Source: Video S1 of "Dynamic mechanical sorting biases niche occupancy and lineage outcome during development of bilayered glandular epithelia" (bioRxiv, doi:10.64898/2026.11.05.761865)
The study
The authors use mouse embryonic gland explants (mammary, lacrimal, salivary, prostate) and organoids, with live imaging and genetic or drug perturbations, to ask how outer (basal) and inner (luminal) epithelial cells come to occupy their positions while glands develop.

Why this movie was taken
It is one of four basic movies, one per gland, documenting the explant culture. Embryonic mammary buds were dissected at embryonic day 13 (E13) and cultured with their own mesenchyme (stroma) on an insert at an air-liquid interface. No treatment is mentioned, and the genotype is not stated. It is a single greyscale brightfield panel with no fluorescent marker, so grey levels do not report a specific molecule. Time zero is E13 plus 5 days in culture. The file has 40 frames; the frame interval and total duration are not stated for this movie, and no clock is printed. Scale bar (white, bottom right) 50 µm. The brightness step across the middle and the dark round object at the top right are not explained.

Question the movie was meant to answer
What happens to the shape and extent of the mammary epithelium within its stroma over time in culture?

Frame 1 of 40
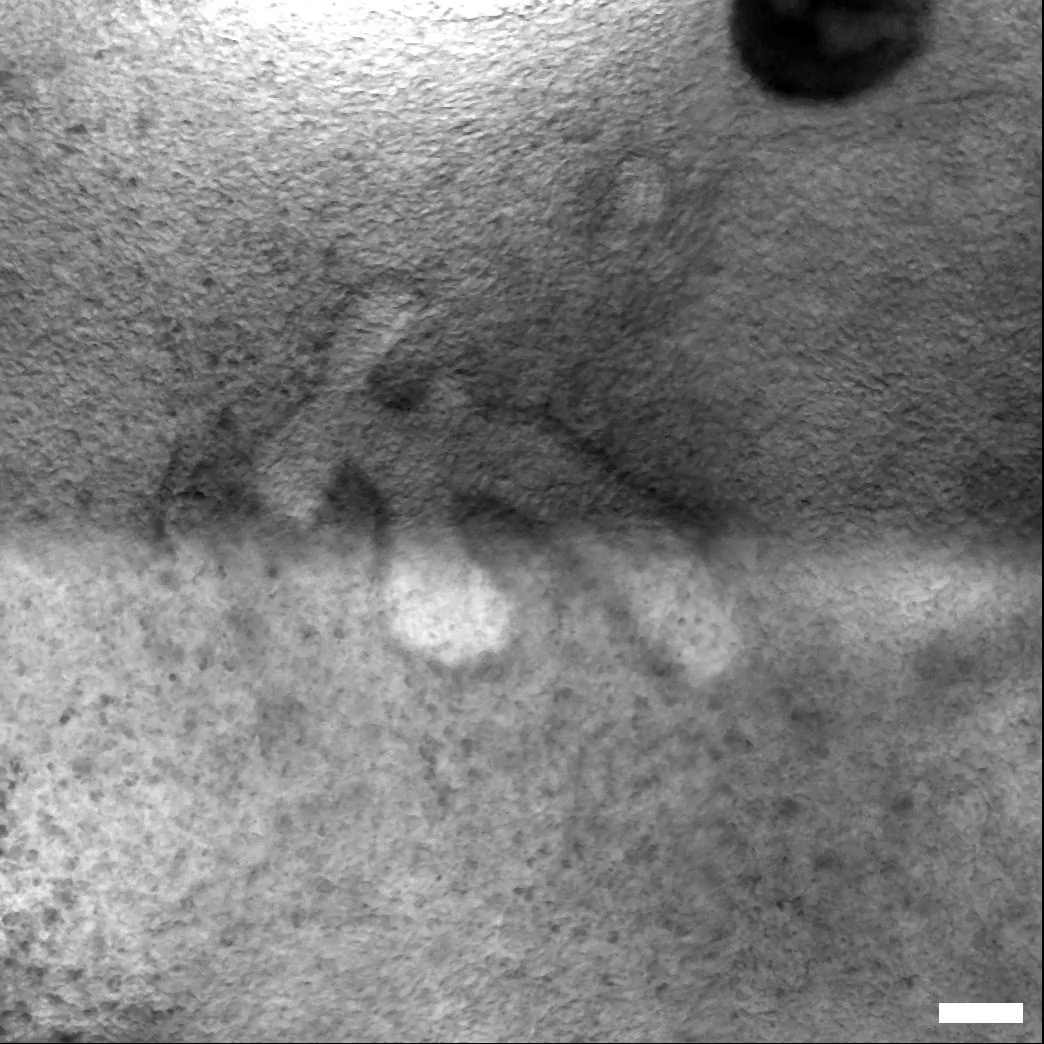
This mammary rudiment has already left the bud stage and become a small branched tree, as expected five days after E13 explantation. Smooth-edged epithelial arms meet in a central trunk region. Two blunt, rounded ends, roughly 55-70 µm wide, project into the stroma on one side, a narrower arm extends the opposite way, a short stubby lateral arm leaves beside it, and a faint pale knob sits on the trunk edge facing the narrow arm. A small oval profile farther off may be another tip or a duct seen end-on. The granular tissue all around is mesenchyme, mostly fibroblast-like cells and matrix, and probably some fat precursors.

In the embryonic mammary gland, stromal signals such as FGF10 [PMC11183262] and the epithelium's own proliferation and cell rearrangement drive the bud to sprout, elongate and branch. Multipotent epithelial cells gradually become restricted to an outer basal layer, which contacts the basement membrane, or to inner luminal positions. Embryonic rudiments branch as a solid mass of epithelium [PMC10959526]; lumens open later.

The two layers cannot be told apart here without a marker, and the paler tip interiors reflect how tissue transmits light, so they are not evidence of a lumen. The abrupt change in background brightness across the trunk also makes branch connections there uncertain. The movie can test whether these tips advance, widen or split as the stroma gives way, and whether new branches arise from the existing ducts.

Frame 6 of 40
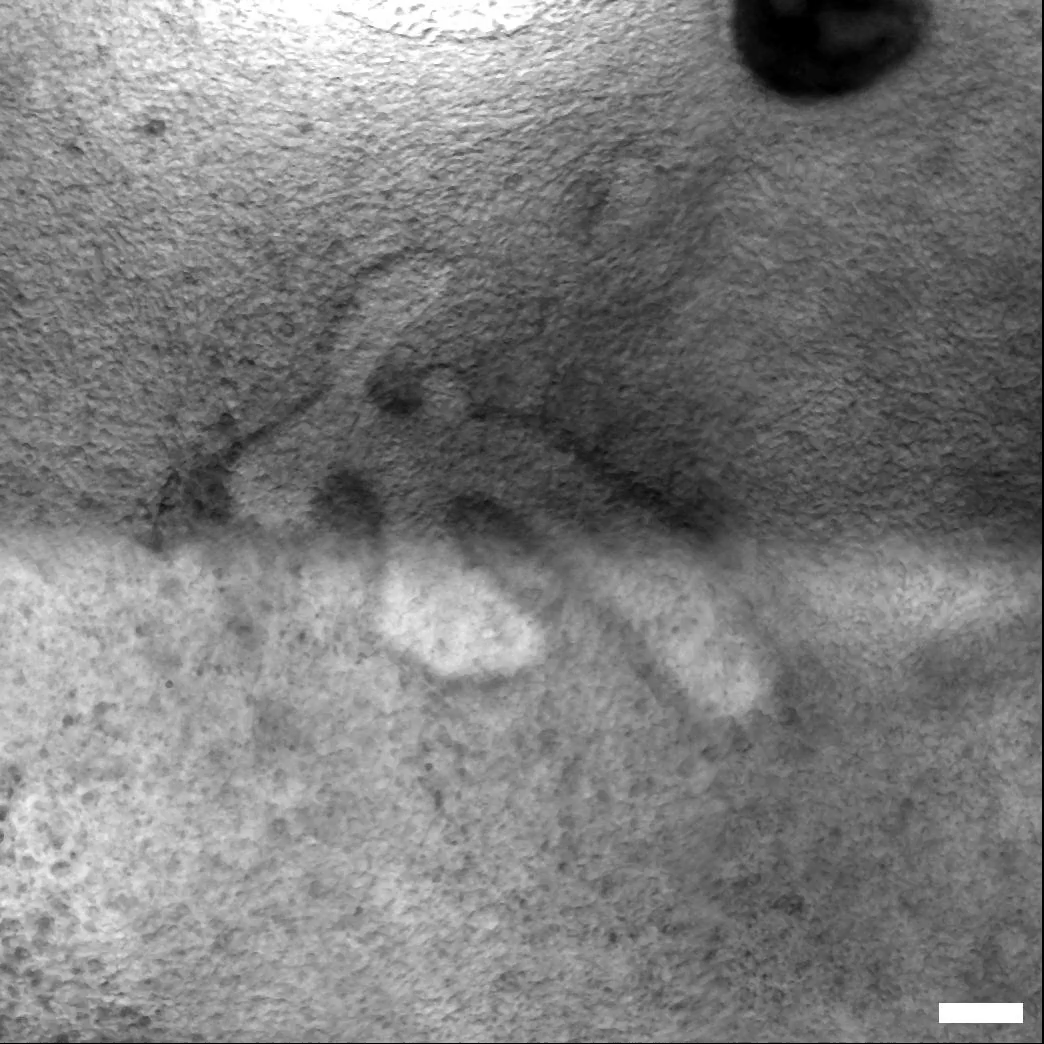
The epithelium is growing mainly by advancing and reshaping its ends, while the central trunk keeps almost the same outline. The outer of the two large branches extends about 25-30 µm into the stroma at similar width, and the arm on the opposite side lengthens by roughly 20-25 µm. The short lateral arm broadens and pushes out about 15 µm, and the knob on the trunk edge becomes a clear round profile about 25 µm across.

The other large tip behaves differently: it widens from about 70 to 100 µm, mostly toward its neighbour, with little forward advance, and its rounded front becomes flatter and skewed. That could be a turn or preparation to split, but no cleft is visible yet.

Other live imaging of embryonic mammary glands shows tips advancing by directional cell migration, supported by proliferation in the tip [PMC10300433]. Both are probable here, but individual cells cannot be followed. The stroma must yield or remodel ahead of the tips. The distant oval profile fades but is still visible, possibly because it is leaving focus, so this is not evidence of regression.

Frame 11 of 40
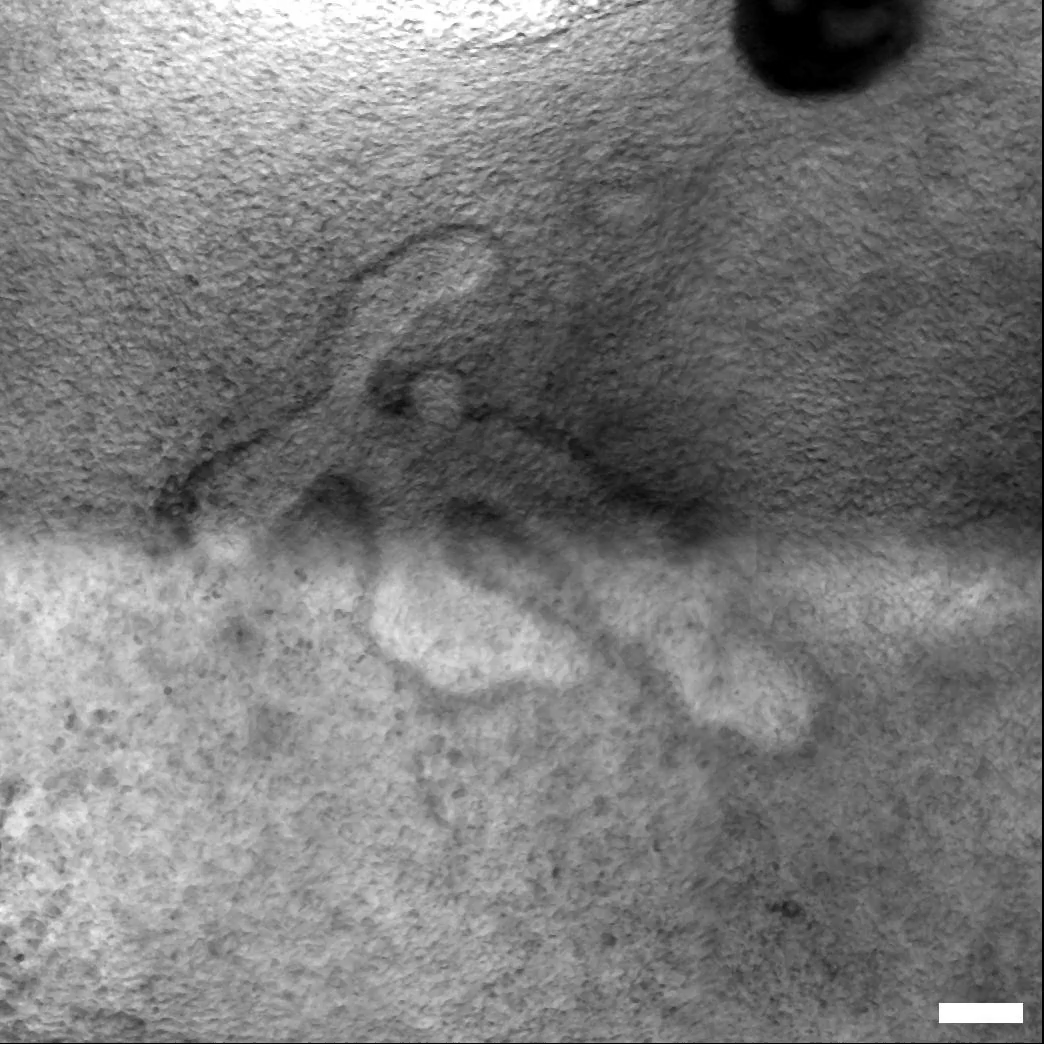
The epithelium keeps growing at its ends, and the wide tip has committed to a direction. Its flattened front has drawn out into a taper reaching about 25-30 µm toward the neighbouring branch, while the opposite shoulder barely moves. This looks more like a turn by one-sided growth than a split, although a shallow dip in the leading edge leaves an unequal bifurcation possible.

The outer branch advances by about 30-35 µm and its end swells and bends sideways, while the opposite arm extends about 25-30 µm with a rounder tip. The lateral arm, only stubby before, now elongates as fast as any other end, by about 35 µm. Such asymmetry probably reflects local differences in proliferation, cell movement or stromal resistance, none of which is resolved here.

The two large ends are converging but still separated by stroma. In postnatal mammary gland, TGF-β helps keep ducts apart; whether these tips avoid each other remains to be seen. The distant oval profile is fainter and smaller, which fits a structure slipping out of focus.

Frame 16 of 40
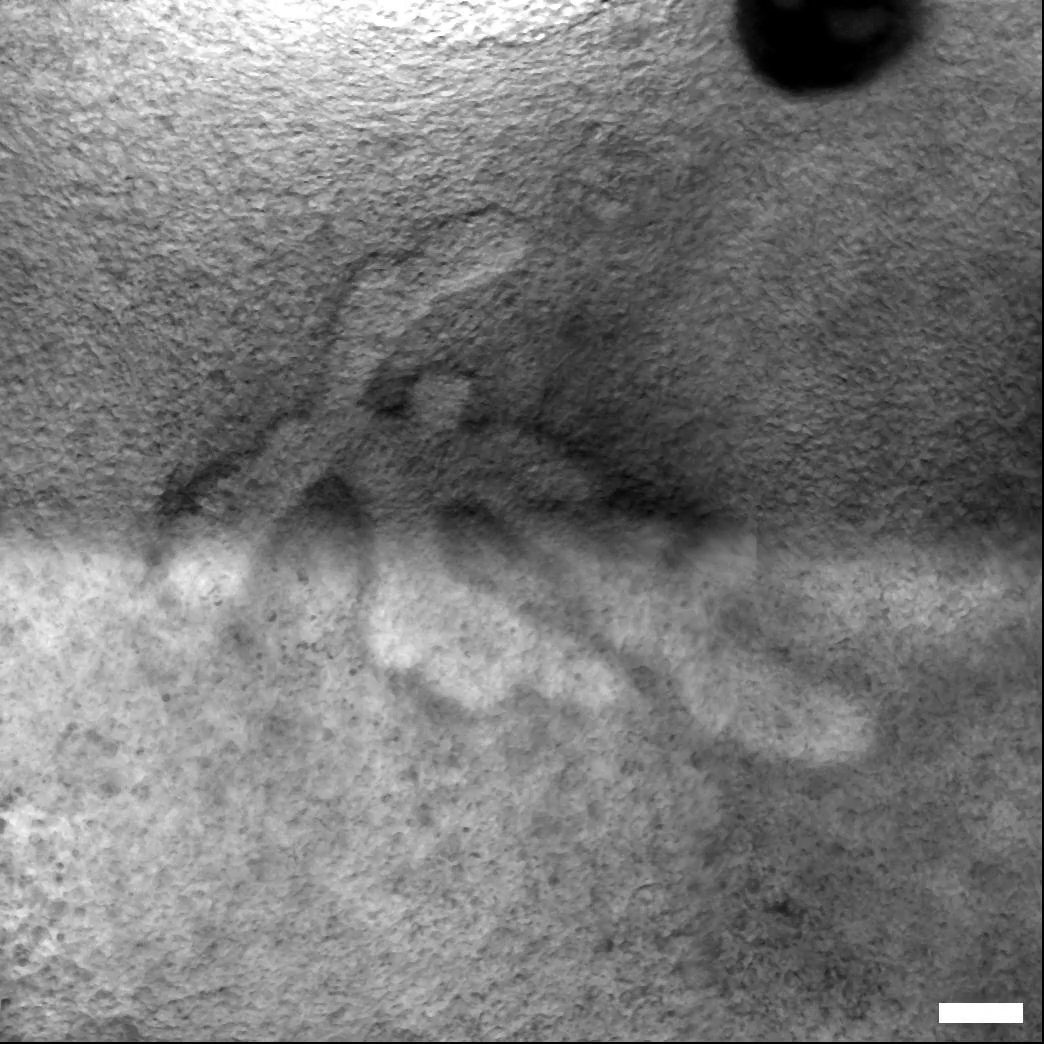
The wide tip now looks more like an unequal split than the simple turn I favoured earlier. Its leading lobe advances another 20-25 µm toward the neighbouring branch, while a blunter lobe persists in the original direction and the dip between them deepens. Probably the epithelium advances faster on either side of the dip than within it: in other embryonic mammary glands, cell cycle and motility are both locally repressed at the branch point [PMC10300433]. Local stromal resistance or basement-membrane accumulation could also hold the cleft back. Whether the smaller lobe becomes a branch is still open.

The outer branch extends steadily by about 35 µm, its swollen end becoming a longer, more even finger that bends away from its neighbour. The stroma between the two narrows to roughly 30 µm but remains continuous. This fits mutual avoidance, but independent turning would look the same.

The opposite arm gains about 20 µm and tapers, and the lateral arm pushes out another 25 µm or so. The trunk axis barely moves, but the round knob on its edge widens from about 27 to 34 µm, so growth is concentrated at the ends without being confined to them.

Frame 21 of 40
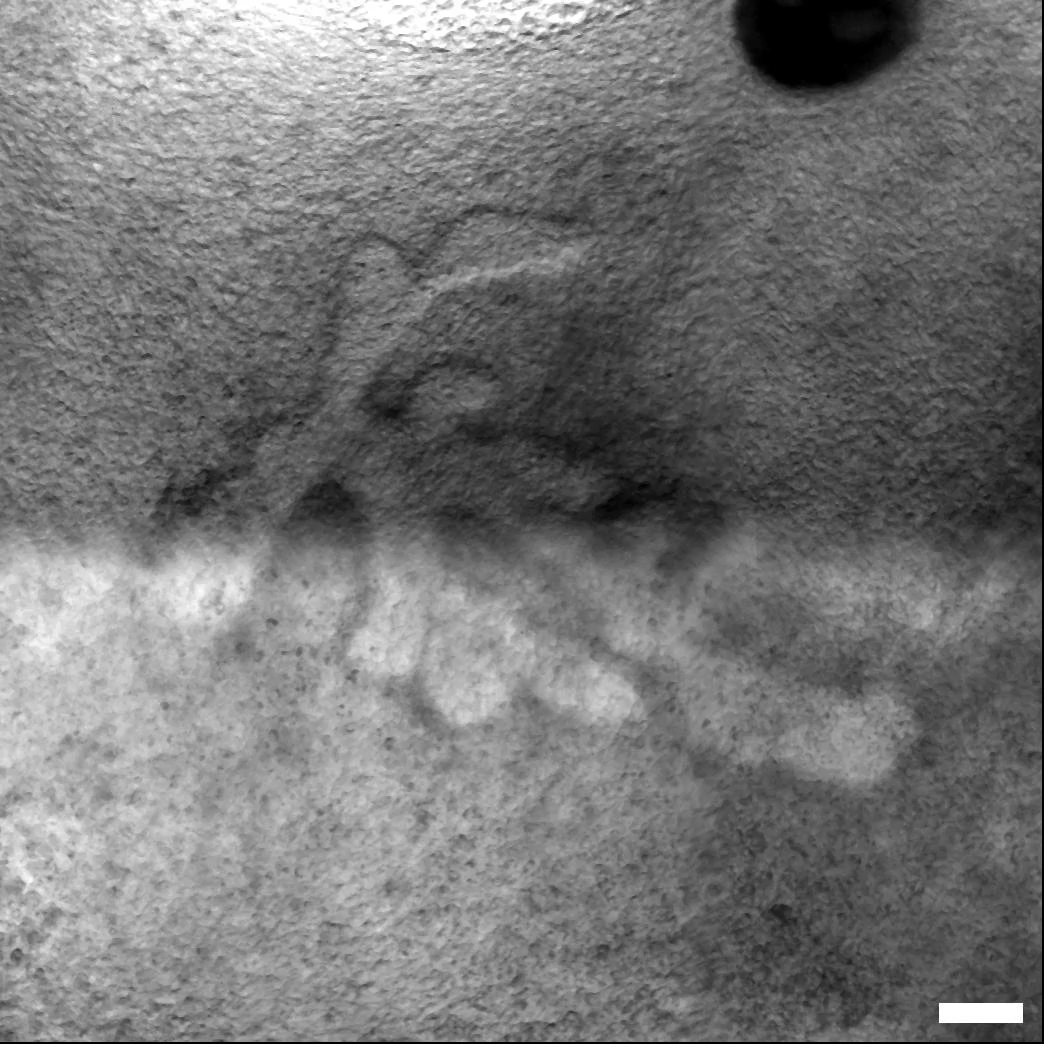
The mammary epithelium has shifted from mostly extending its ends to multiplying them. The wide tip was not simply dividing in two, as I suggested: a second cleft cuts into its blunter part, leaving three rounded lobes. This cleft becomes distinct partway through the interval and then deepens, while the middle and leading lobes advance only about 10-15 µm. Faster growth or cell movement in the lobes beside restrained cleft bases would produce this, perhaps with basement membrane stabilising the clefts.

The opposite arm also forks. Its near shoulder rounds into a separate bud behind a sharp notch, while the main end extends about 35-40 µm. The knob on the trunk edge stops being round and draws out into a short duct about 50 µm long, a second flank branch. Embryonic mammary gland in culture uses both tip splitting and lateral branching, with lateral events in the majority [PMC10959526], and both of these look closer to lateral branching.

The outer branch advances about 30 µm and its end broadens and flattens, possibly before another split. Stroma still separates it from its neighbour, consistent with avoidance but not proof of it.

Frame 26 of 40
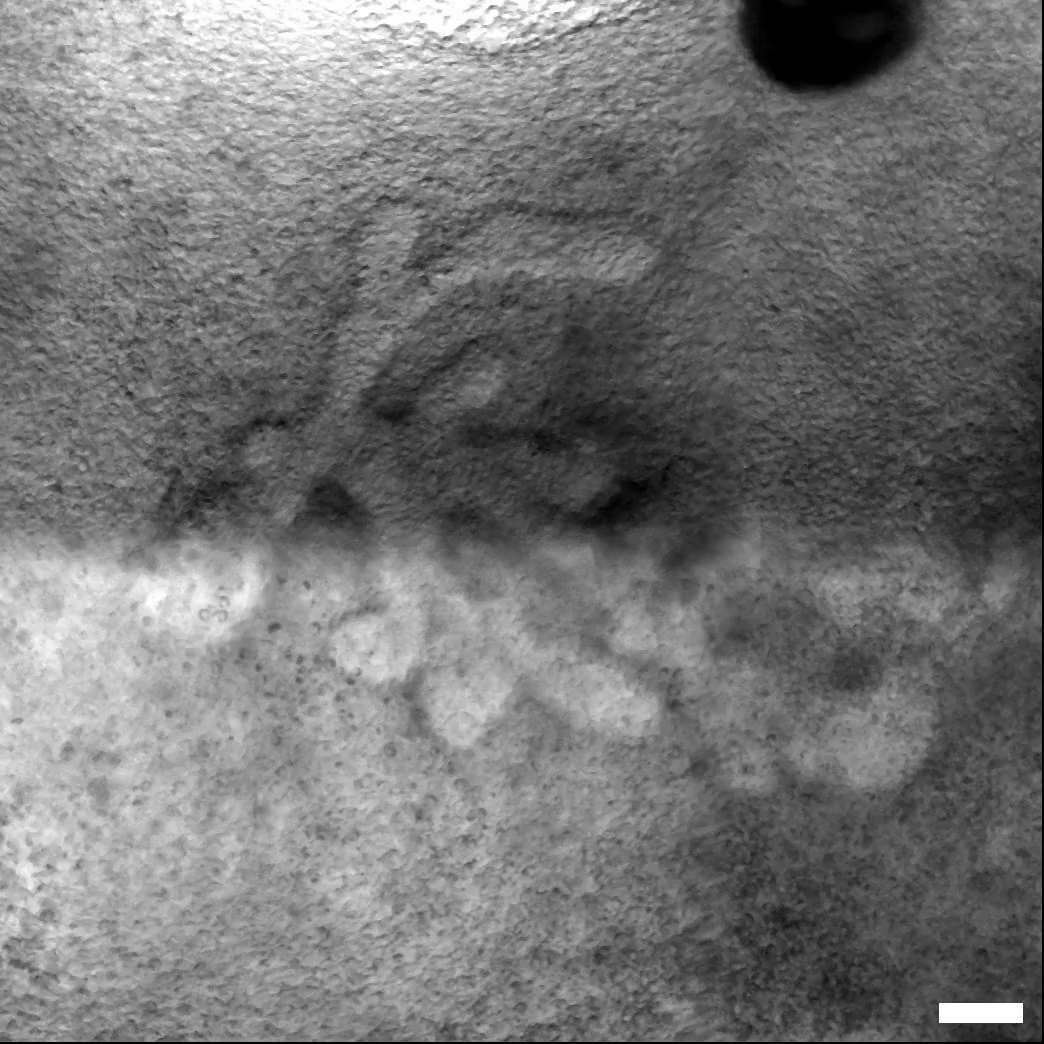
The epithelium keeps adding branch points, now mostly along the flanks of ducts. The outer branch's swollen end broadens and advances only about 10 µm, while a notch partway through the interval sets off a smaller bud just behind it, more like an unequal split or subterminal budding than the even split I anticipated. At the inner base of the same branch, a pair of small rounded buds emerges in the stretch beside the leading lobe. Another small bud becomes distinct beside the trunk, near the base of the opposite arm. The short duct from the trunk edge swings round to run alongside that arm.

Of the three lobes, the middle and leading ones advance about 10-15 µm, while the rear one rounds up and turns away from the middle. Their clefts persist, so they are probably becoming separate branches. The opposite arm gains about 40 µm at nearly constant width, and its side bud lengthens too. Elongation and branching thus run concurrently, and new tissue is filling the space beside the leading lobe without visible fusion, which gives little support to long-range avoidance.

In the stroma beside the rear lobe, small dark round bodies are now scattered. They could be lipid droplets in fat precursors or dying cells, though focus may contribute.

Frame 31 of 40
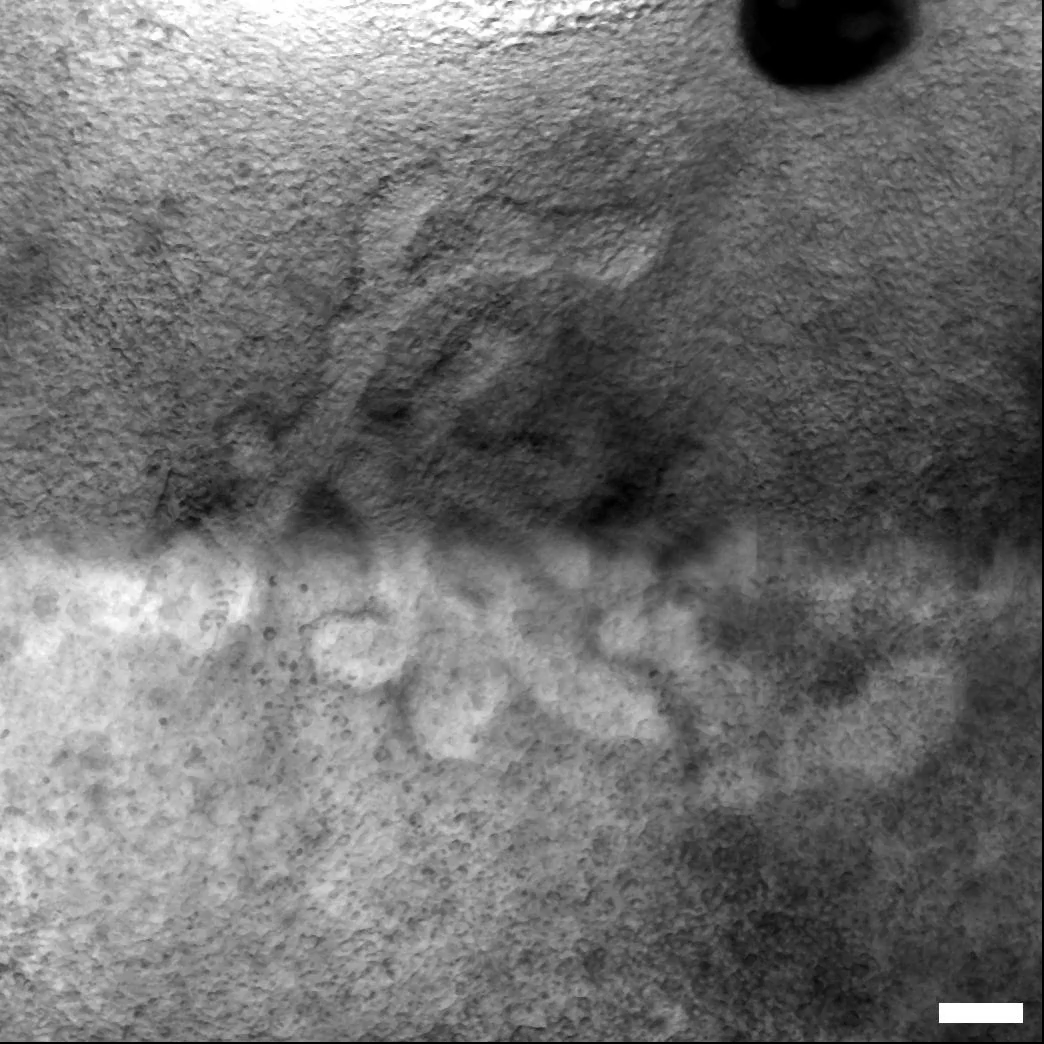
The epithelium keeps remodelling, but growth has shifted among its ends. The opposite arm, previously the fastest, gains only about 5-10 µm as its end flattens, while its side bud swells and pushes out roughly 20 µm, now resembling a true branch. The slowdown could precede another split, reflect local stromal resistance or mean the tip is leaving focus. The short duct from the trunk edge, by contrast, extends about 20-25 µm into a slim finger parallel to the arm.

The outer branch's end turns away from its neighbour and extends about 15-20 µm into a curved finger. The bud behind it enlarges, and the pair of buds at its inner base is now clearly split by a notch. The rear lobe advances about 10-15 µm and hooks back toward the trunk. The middle and leading lobes gain only about 10 µm each, and a thin stromal seam still separates the leading lobe from the buds beside it.

The small trunk bud persists, making a focus artefact less likely, and a pale profile bulges from the trunk's far shoulder, probably another bud. Uneven proliferation and cell rearrangement would explain these differences, but neither is resolved.

The stromal round bodies grow more numerous, and some now show a dark ring around a pale centre.

